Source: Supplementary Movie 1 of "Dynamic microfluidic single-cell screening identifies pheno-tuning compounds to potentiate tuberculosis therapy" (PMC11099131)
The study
The authors build a microfluidic platform with 32 pairs of microchambers to image live mycobacteria while changing their environment, and use it to screen compounds for effects on single-cell variation in a DNA damage reporter.

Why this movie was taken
It is part of the basic characterization of the platform, before any compound is tested. Wild-type Mycobacterium smegmatis, taken from exponential phase, is filmed in one randomly chosen microchamber. A flexible membrane is lowered pneumatically to hold the bacteria against the coverslip, under a constant flow of fresh 7H9 medium. No drug is given. Single panel, one field of view; it appears to be phase contrast (bacteria dark) shown in a yellow tint. The strain is wild type and no fluorescent marker is described for this movie, so the yellow is probably only a display colour. One frame every 20 min; the printed clock (hours:minutes) runs from 00:00 to 20:20. Scale bar 5 µm.

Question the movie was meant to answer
How do untreated bacteria behave over time when confined in a microchamber of this device, and how are they arranged in space?

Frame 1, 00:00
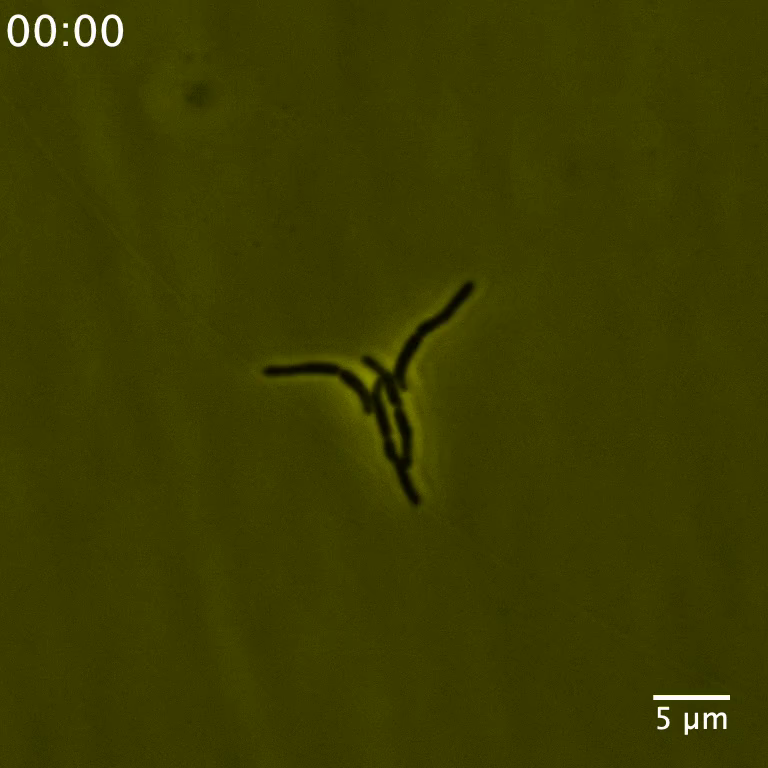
The founders here are a small clump of *Mycobacterium smegmatis*, a rod-shaped relative of the tuberculosis bacillus. Its stiff, layered envelope combines peptidoglycan, arabinogalactan and an outer mycolic-acid membrane. In other work, mycobacteria insert new wall near the poles rather than along the sides, usually faster at the old pole. Daughters therefore differ in size and growth rate, and they often stay attached after septation, then snap apart into a V. Well-fed cells typically double in about three hours. The movie asks whether cells pressed under the membrane, with fresh medium flowing, can sustain that cycle, and whether their descendants stay in a flat layer where each can be followed.

At the start, roughly half a dozen or more rods form a three-armed cluster, with most of the chamber empty around them. The cells are uniformly phase-dense, as expected of intact cytoplasm, though one frame cannot show growth. The arm of about 8 µm on one side is divided by a narrow gap, probably a recent division whose daughters remain end to end; the bent opposite arm may be one long cell or an unseparated pair. Side-by-side rods at the centre, with a few apparent overlaps, suggest sibling cohesion or clumping carried over from culture. The clump is therefore not necessarily a single-cell lineage.

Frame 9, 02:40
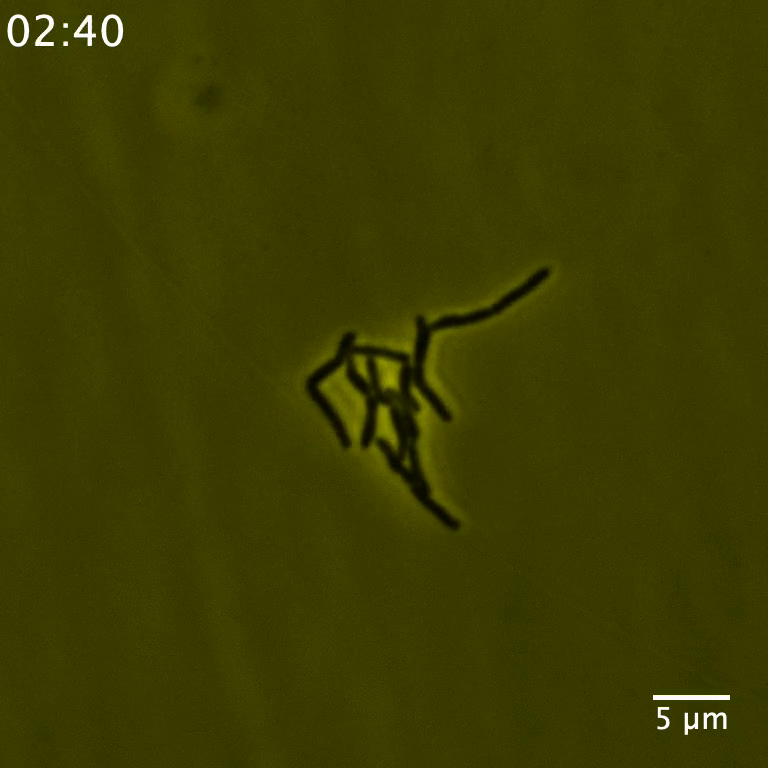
The cells are growing and dividing under the membrane, with no visible arrest at loading. The outer cell of the paired arm and its counterpart on the opposite arm each lengthen from roughly 4.5-5 µm to nearly 9 µm. That implies a doubling time near three hours, although the first length now belongs to two daughters joined at a hinge.

That hinge appears between 01:00 and 01:20, when the nearly straight cell kinks at its middle; by 02:40 the angle is about right or sharper. In other work, turgor tears the outer wall over a finished septum on one side, leaving the other side as a hinge. Continued growth probably folds the pair further. The opposite arm is now clearly a pair, since one cell's end protrudes past the junction, and its inner cell has also bent. These folds open the clump into a crossed mesh. Central rods still overlap, so a flat layer is not yet established.

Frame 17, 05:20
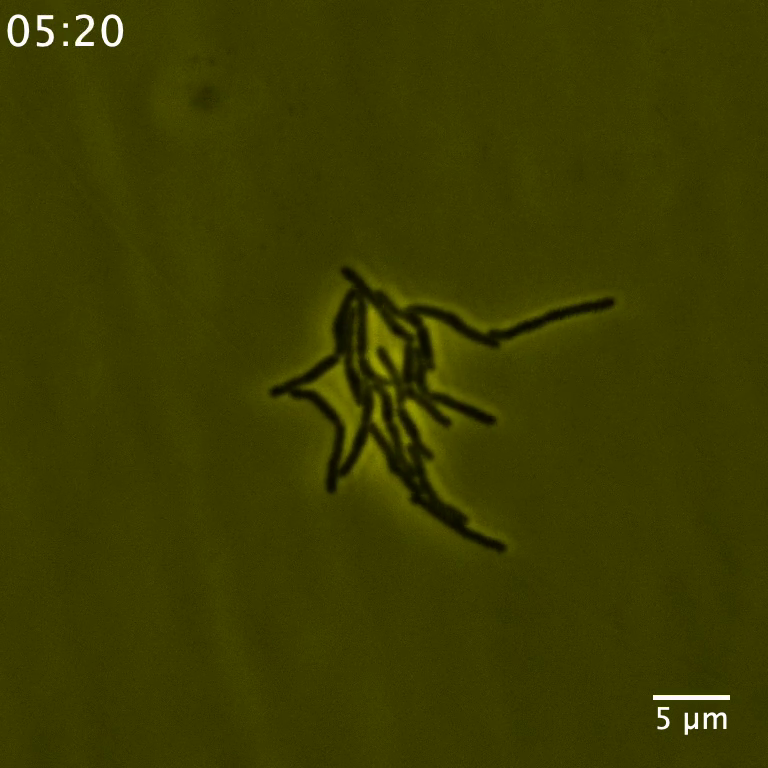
The cells keep cycling, and the daughters from the earlier divisions are reaching division size themselves. Each half of the outer cell in the opposite arm was about 4.5 µm. The outer daughter is now about 8 µm and the inner only about 6 µm, which fits unequal sister growth, although crowding may hide the inner cell's far end. The lower daughter of the first V has grown from under 5 to about 8 µm and bent mid-length, probably at a new septum, though contact with its neighbour could also bend it.

The opposite arm folds sharply by 03:40, then partly reopens by 04:00. Folding is therefore not the one-way process my last note implied; flow or tension from attached cells could swing a flexible hinge back. At both hinges, one sister's end later overhangs the other, consistent with growth at the new poles. Between 04:20 and 05:00, other rods swing outward abruptly, probably by V-snapping. Central cells still cross, so spreading has not yet produced a clean monolayer.

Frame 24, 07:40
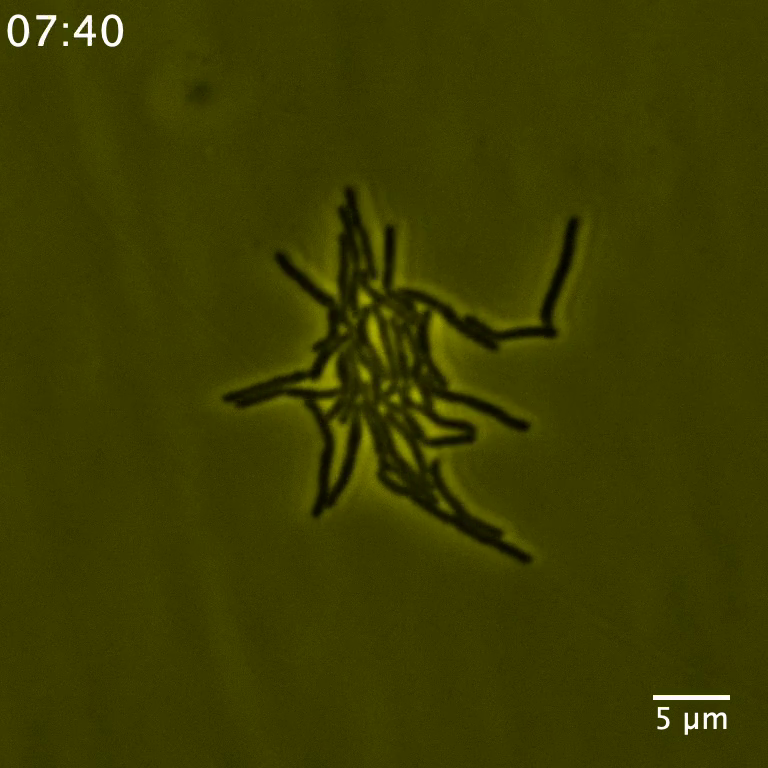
The colony has entered another division round, at about the earlier pace. The outer daughter of the opposite arm, nearly straight at 05:20, kinks by 05:40 and is sharply bent by 06:00, about three hours after its parent became a visible pair. Its halves look unequal: the distal cell is about 5.4 µm and the inner about 4 µm, though overlap may hide some of the latter. The distal cell, probably carrying the older pole, reaches about 7.4 µm by 07:40. This hinge angle barely changes after 06:00, so my earlier idea that growth keeps folding the pair does not fit here; rapid wall failure followed by a stable hinge fits better.

In the first V's lower daughter, the bent halves now overlap at separate ends, which supports a septum rather than mere contact. Other rods swing outward abruptly, one by 06:40 and another between 07:20 and 07:40, probably by V-snapping. Descendants fill the centre while sisters fan outward, but crossings persist, so there is still no clean monolayer.

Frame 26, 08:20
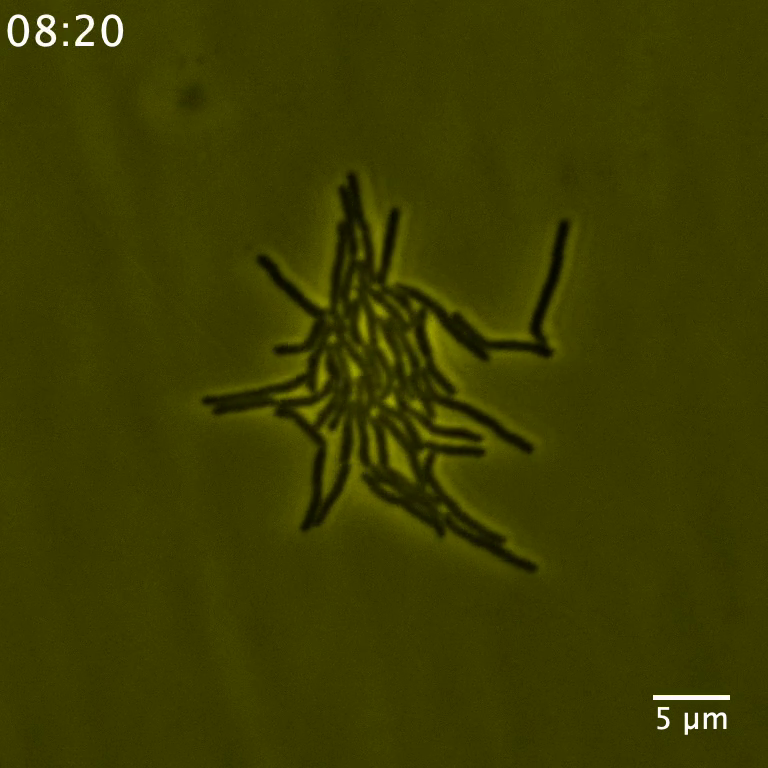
The colony is still growing, and at least one sister pair appears to complete its separation. No bacteria are visible at 08:00, probably because the camera missed this field once; the same cells are back at 08:20, so events here are timed only to 40 minutes. On the right flank, two sisters folded into a tight hairpin share a closed tip at 07:40. By 08:20 they lie side by side with two free ends and a clear gap. This is probably the last wall bridge at the hinge giving way after V-snapping, although a bridge too thin to resolve could remain. The larger bent arm keeps its hinge and much the same angle, so sisters seem to stay tethered for different lengths of time.

On the opposite flank, a short rod now projects about 2-3 µm from the mass, swung out by its own snapping or pushed by neighbours. Several arm tips have moved outward by about 1 µm, as expected if growth inside the colony pushes them. Cells have also shifted relative to one another somewhat more than over earlier 40-minute spans, so a disturbance of the chamber during the gap is possible. More rods and gaps are distinguishable in the core, but crossings persist and the monolayer remains incomplete.

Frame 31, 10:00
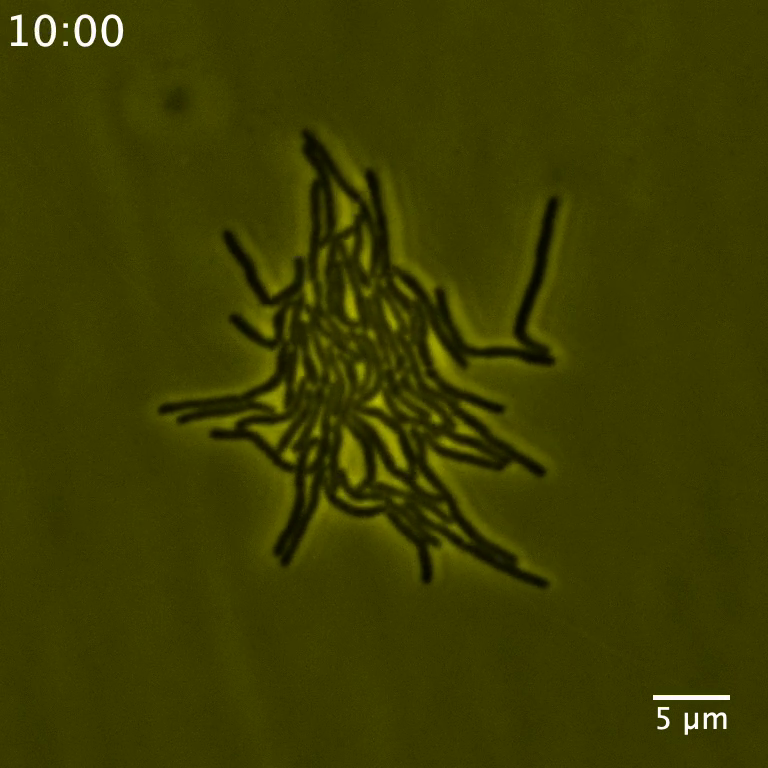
The colony is still turning nutrients into biomass, and its growth increasingly works against its own crowding. Most peripheral tips have moved outward about 2-3 µm after allowing for drift. On the lower flank, rods bow into arcs around new gaps, probably because elongating cells held at both ends buckle.

Division appears to continue. On the left, a straight projecting rod bends into an elbow between 09:00 and 09:20, and a short neighbour swings sharply between 09:20 and 09:40. V-snapping could explain both, although a push could produce the second.

The distal cell of the large bent arm lengthens from about 7.2 to 8.8 µm without kinking at mid-length. Some four hours after its hinge formed, this lineage may be cycling more slowly than the roughly three-hour pace I inferred earlier, though a short foot overlapping its neighbour may hide extra length. Its persistent bend fits prolonged tethering. The core remains crossed, so outward expansion still has not produced a monolayer.

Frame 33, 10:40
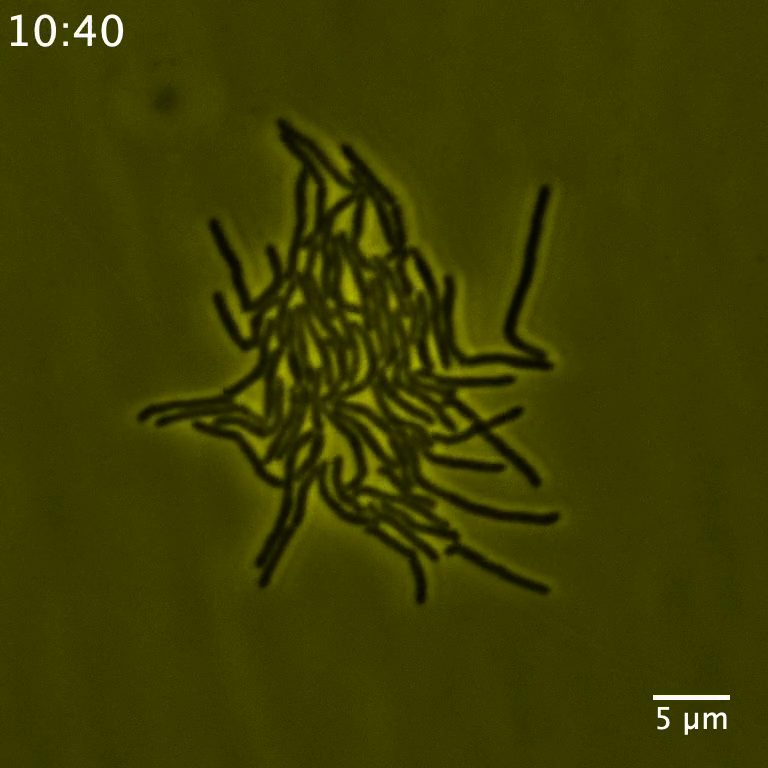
The colony loosens abruptly, possibly releasing strain built up by growth. Its outline changes little by 10:20, but by 10:40 the bundles on its right flank have fanned apart. In the lower bundle, one long rod's tip swings roughly 4 µm away from a neighbour that stays nearly still, leaving that neighbour, about 7 µm long, as a separate projecting rod. The shift is colony-wide: core and edge cells alike move about 0.5 µm out of step with the overall drift and expansion, against about 0.2 µm in the interval before. Growing cells may have loaded adherent bundles until contacts slipped or wall bridges failed, but one V-snap would not obviously move every region at once, so a brief membrane or flow disturbance is as plausible.

The core's rods are easier to distinguish, but two freed rods now cross outside it, so spreading can create overlaps as well as relieve them. One curved rod on the lower flank now shows a free inner end, which weakens my suggestion that these arcs were pinned at both ends.

The large bent arm's straight segment lengthens to about 9.5 µm, still without a mid-length kink, while its persistent foot leaves the cell boundary uncertain.

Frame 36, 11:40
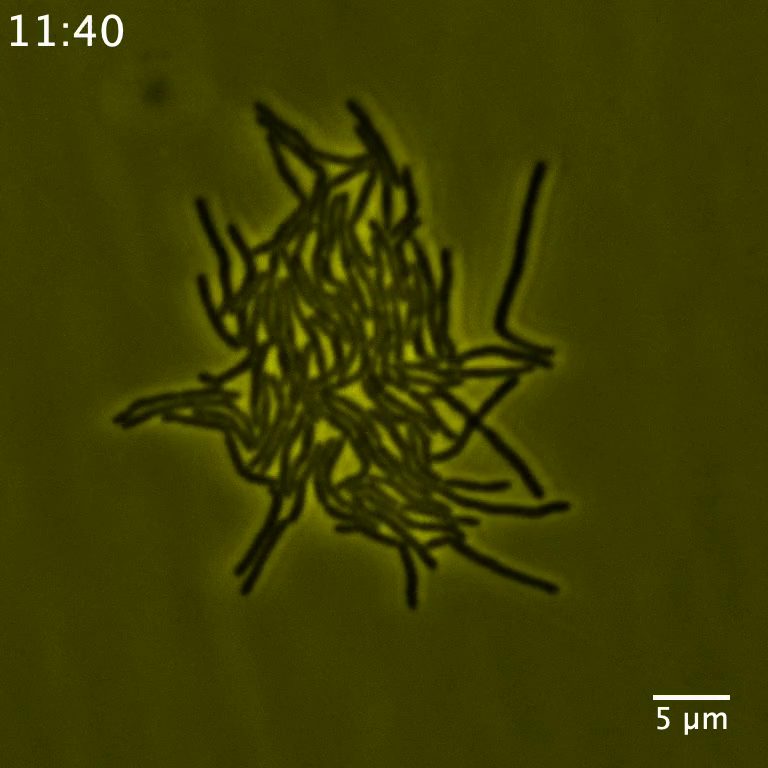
The colony is still growing, and its cells relieve crowding by sliding, bowing and separating. In the upper bundle, rods that formed a nearly continuous chain come out of line between 10:40 and 11:00, leaving two overhanging ends, probably through wall-bridge failure or slipping between siblings. The outer part then advances about 2.5-3 µm by 11:40, after allowing for drift, against about 1 µm for several other tips.

On the right flank, a horizontal rod's inner end now overhangs its upright neighbour and its middle bows. It is probably elongating while squeezed between the mass and the large bent arm. Just below, one freed rod swings toward its neighbour, so snapping and fanning are not always lasting. The two crossed rods stay crossed.

The bent arm's straight segment reaches almost 11 µm, double its length at 06:00, still without a kink. Slow cycling fits; so does a completed septum that has not yet snapped, which unlabelled imaging could miss. The core has broadened and many rods there are individually distinguishable, but the layer is not fully flat.

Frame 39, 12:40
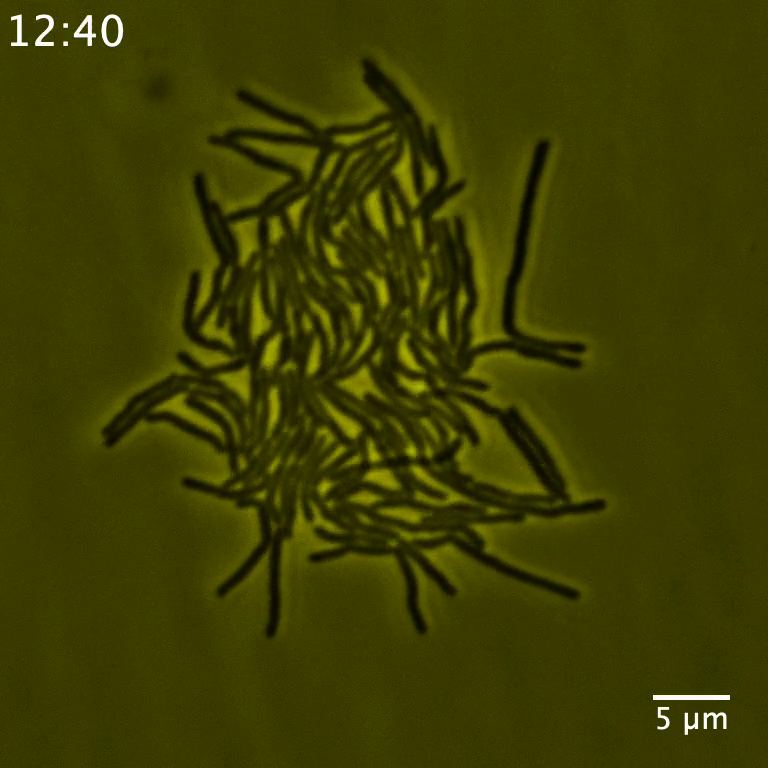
The colony has another burst of rearrangement as its biomass grows: most large movements fall between 12:20 and 12:40. On the lower left, two nearly parallel rods splay about 45° apart, and at the top a folded bundle opens into a separate rod and a swung V. The burst reaches core and edge alike, and the colony dilates about twice as much as in the preceding intervals. V-snapping of siblings spreading growth-stored strain could do this, but such near-simultaneous change also fits a membrane or flow disturbance.

The crossed rods on the right flank lose their crossing after 12:20, leaving two cells side by side there, while a dark rod now lies across neighbours inside the lower mass. The rearrangement thus resolves one overlap and makes another. Several tips have advanced 2-3 µm.

The bent arm's straight segment reaches about 12 µm, and a mild bend now appears in it for the first time, about 3 µm from the elbow. This makes hidden, unsnapped daughters more plausible; in other work, M. smegmatis sisters can separate while still in line, more often when confined (PMC4999543). One slow-dividing, bent cell remains possible. The foot also lengthens, so growth continues on both sides of the elbow.

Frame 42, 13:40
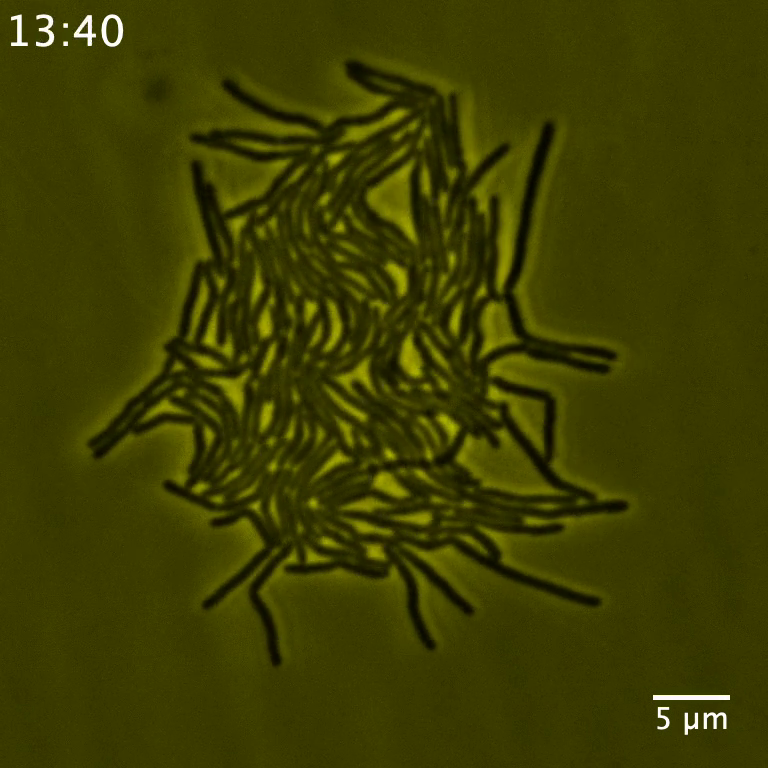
The colony's peripheral cells are dividing visibly while its crowded core buckles. On the right flank, the outer of two side-by-side rods kinks by 13:20 and forms a clear V by 13:40, with halves of about 3.5 and 4 µm. At the lower left a straight rod bends at 13:20 and sharply by 13:40, into parts of about 3 and 5 µm. Both fit V-snapping.

The mild bend in the large arm persists through 13:20 and becomes a sharp kink by 13:40, about 3 µm from the elbow, leaving a straight portion near 11 µm. This supports a hidden cell boundary over one undivided cell. The short piece runs smoothly round the elbow into a tine of the foot about 5 µm long that ends freely. If these are one bent cell of about 8 µm, the new boundary lies nearer the middle of the chain, and the elbow I treated as a sister hinge may be only a bend within a cell. The long portion may still hide another septum.

In the upper core, a gap widens steadily as parallel rods bow around it, probably buckling under growth pressure. The dark rod across the lower mass persists, so this overlap is not resolved.

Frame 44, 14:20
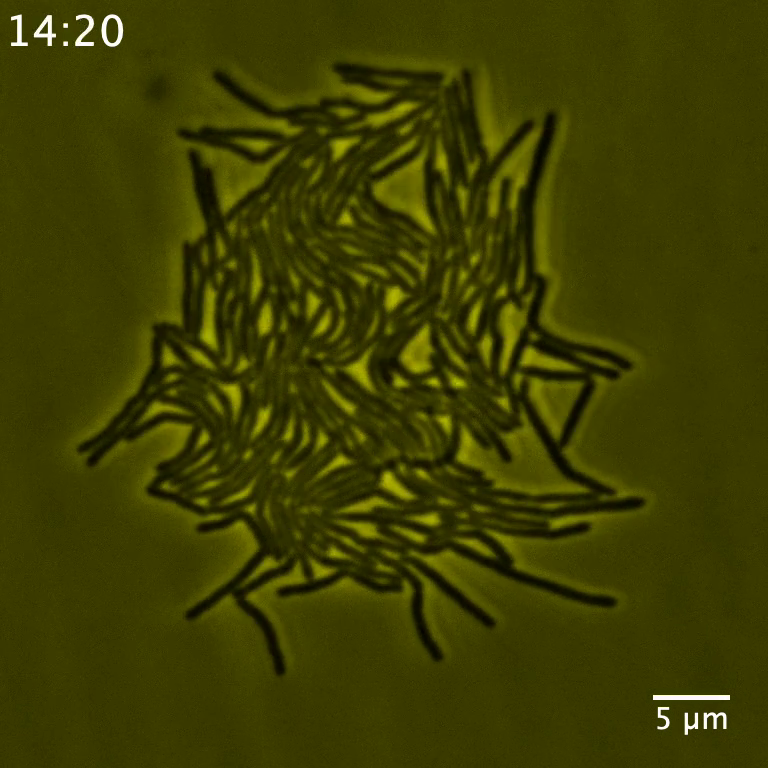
The colony keeps growing, and pressure from its flank is now reshaping the large bent arm. Upright rods in the upper right mass advance roughly 1-1.5 µm and close most of the gap beside the arm's long portion, which now bows gently along them. At its lower junction, the short piece slides outward by 14:00, so two ends lie side by side. This strengthens the case for a real cell boundary there; crowding probably drove the slip, though a failing wall bridge could have allowed it.

Both recent bends tighten in steps: the right-flank V from about 100° to 70°, and the lower-left one from about 125° to 90°. Their visible segments mostly lengthen too. My rapid-snap, stable-hinge account is therefore too rigid: a hinge can keep folding as sisters grow or neighbours push.

The upper-core gap and the dark rod across the lower mass persist, so neither the buckling nor that overlap has resolved.

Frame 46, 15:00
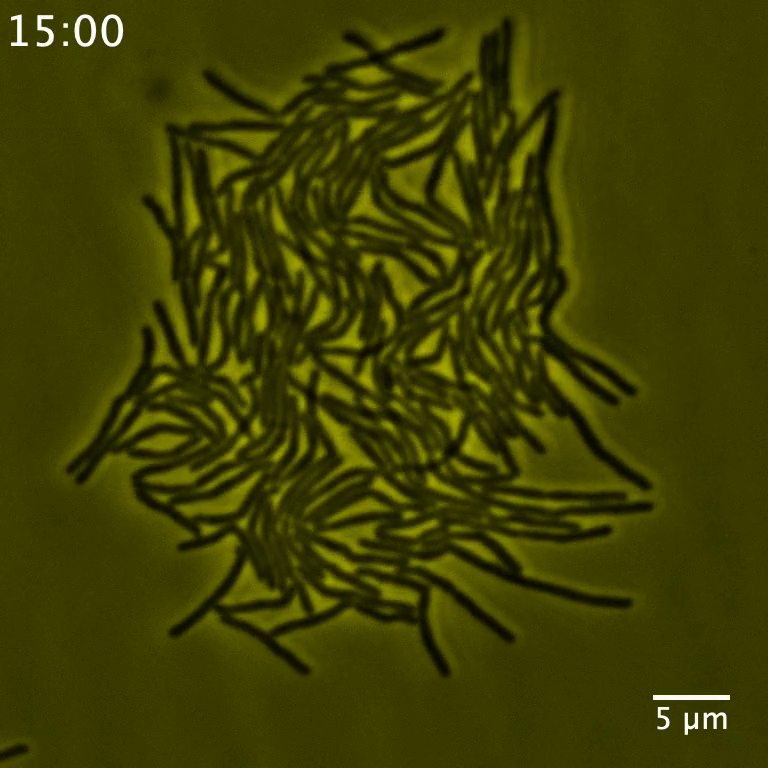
The colony abruptly loosens throughout, mostly after 14:40. Gaps open between previously packed core rods, and peripheral groups reorient. This is the third and largest such jump, after those at 10:20-10:40 and 12:20-12:40: cells in core and edge move about 0.6-0.7 µm out of step with drift and overall expansion, against about 0.2-0.3 µm in the interval before. Growth alone is too slow for this. It may have stored strain that cell separation or slipping then released, but a change in membrane pressure or flow could move every region at once.

At the top, one bundle moves outward about 4 µm, while two rods splay into a crossing. On the left flank, a shared tip opens into two free ends, probably a wall bridge failing. The lower-left hinge folds from about 90° to 45°, again showing that hinges can keep closing.

The right-flank V, intact at 14:40, is gone by 15:00, probably detached and washed away, though it could have been pushed into the mass. In the same interval a rod outside the colony enters the field's far corner, faster than growth would carry it; both events favour a chamber-wide disturbance without proving one. The dark rod still crosses the lower mass, and new dark crossings appear in the core, so looser packing does not yield a monolayer.

